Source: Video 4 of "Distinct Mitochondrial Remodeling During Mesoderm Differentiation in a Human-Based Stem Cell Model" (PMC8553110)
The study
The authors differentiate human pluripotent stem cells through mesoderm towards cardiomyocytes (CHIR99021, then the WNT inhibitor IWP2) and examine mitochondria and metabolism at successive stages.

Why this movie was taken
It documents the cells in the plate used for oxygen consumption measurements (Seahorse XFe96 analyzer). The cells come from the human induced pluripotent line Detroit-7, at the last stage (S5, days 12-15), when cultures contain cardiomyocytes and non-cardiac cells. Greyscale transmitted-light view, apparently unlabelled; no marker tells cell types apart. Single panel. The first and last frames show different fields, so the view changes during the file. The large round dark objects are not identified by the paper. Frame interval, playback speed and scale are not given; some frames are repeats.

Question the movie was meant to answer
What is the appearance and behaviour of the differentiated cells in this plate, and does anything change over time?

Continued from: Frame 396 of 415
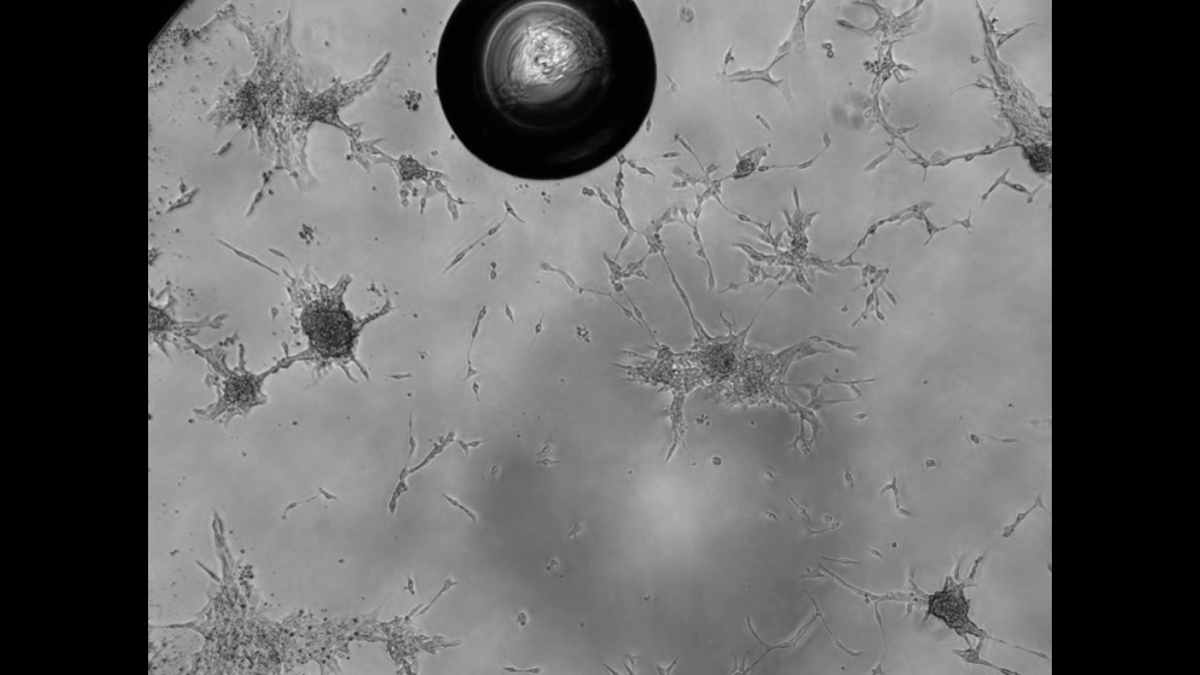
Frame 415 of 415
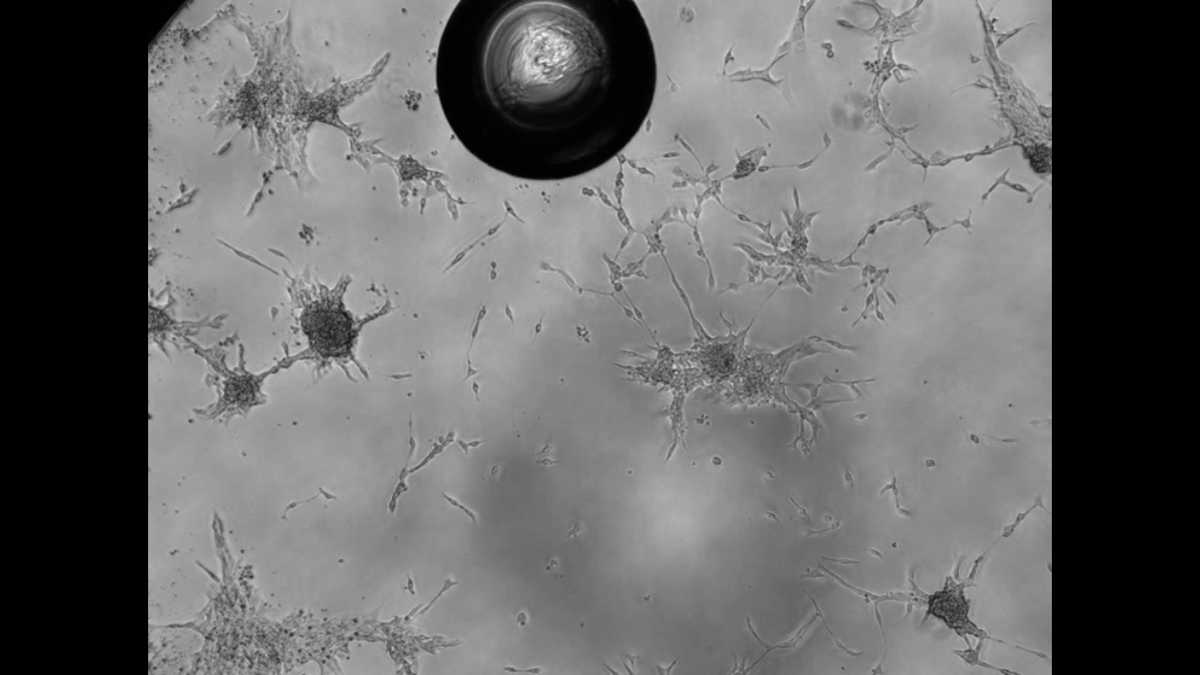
The cells are still beating when the recording ends. The rim mass contracts at frame 398 and eases out by 414, the crowded mass shortens from 401 to 413, and the smaller bridged aggregate draws in at about 410. The larger aggregate follows at 414 and is held shortened in the last frame, about 31 frames after its previous beat. The small aggregate moving first suggests that excitation sometimes starts on its side of the bridge.

The large cluster stays at rest, although its earlier beats came every 21 to 34 frames and more than 50 have passed since its last. It has skipped or slowed, while the rim mass that last beat with it carries on, which argues against a dependable link between them.

Taken together, dense clusters in what are probably two wells contract spontaneously by about half to one percent while the sparse spindle cells followed here do not visibly move. This supports functional cardiomyocytes concentrated in the clusters. How hard their mitochondria work cannot be seen; in Seahorse assays generally, oligomycin separates respiration coupled to ATP synthesis from proton leak.

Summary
Cells derived from Detroit-7 iPS cells adhere to the floor of Seahorse wells and to one another, and many of the dense clusters they form beat spontaneously. Probably, calcium release shortens sarcomeres in cardiomyocytes within the clusters and gap junctions spread the beat inside each one. The shortening is small, about half to one percent, so it is easily hidden by plate movement. Lone spindle cells show no matching movement.

In frames 1–161, a branched island beats about every 22 to 30 frames, mostly out of step with clusters beside the upper stop, until both contract at frame 154. By frame 171 the view has reached what is probably a second well. There an elongated island, a mass near the rim and a large cluster contract together at frames 219 and 248, while a compact knot follows 8 to 11 frames later. From frame 302 the large cluster beats out of step with the island. In frames 343–415 the bridged aggregates, knot, rim mass, large cluster and crowded mass contract in turn. Elapsed time is unknown because no frame interval is given.

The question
The movie answers in large part. Appearance: the cells are mostly spread and attached but unevenly distributed, from sparse spindle cells (frame 1) to a crowded rim (frame 171) and compact aggregates (frame 308). Differences between fields reflect travel across the plate.

Behaviour: the dense clusters contract inward and return to the same outline, repeatedly and in both wells, which supports functional cardiomyocytes in this plate. Contraction is abrupt and relaxation often slower. I saw no division, detachment or crawling. The view refreshes only about every three frames, so beat shape and exact onset are not resolved. The movie cannot identify individual cardiomyocytes, establish that still cells are non-cardiac, give beats per minute or measure mitochondrial activity.

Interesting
Clusters apparently separated by bare substrate sometimes beat together (frames 219 and 248) and sometimes do not (frames 302 and 309). Thin non-cardiac cells may link them weakly, or pacemakers of similar rate may drift in and out of step. Cardiomyocytes joined by fibroblasts can gain and lose synchrony (PMC3123623). The timing is clear within the coarse sampling, the cause is not. Fast calcium imaging, cutting a strand or blocking gap junctions would test it.

The large cluster contracts at frames 302, 333 and 363 and then stays at rest to frame 415, while the rim mass goes on. It may have lost an outside pacing signal or slowed on its own, perhaps through cooling. I am confident of the pause and unsure of its cause. A longer recording at controlled temperature would help.

Beating is confined largely to dense nodes, in a network of nodes and strands. Cardiomyocytes may be gathered there by supporting cells, as pre-epicardial cells do in another culture (PMC8370973), or replated as clumps. Small round bodies near the rim (frame 171) may be dying cells or debris. Both would distort oxygen rates normalised to total cells. Troponin T and vimentin staining with live/dead counts per well would test this.

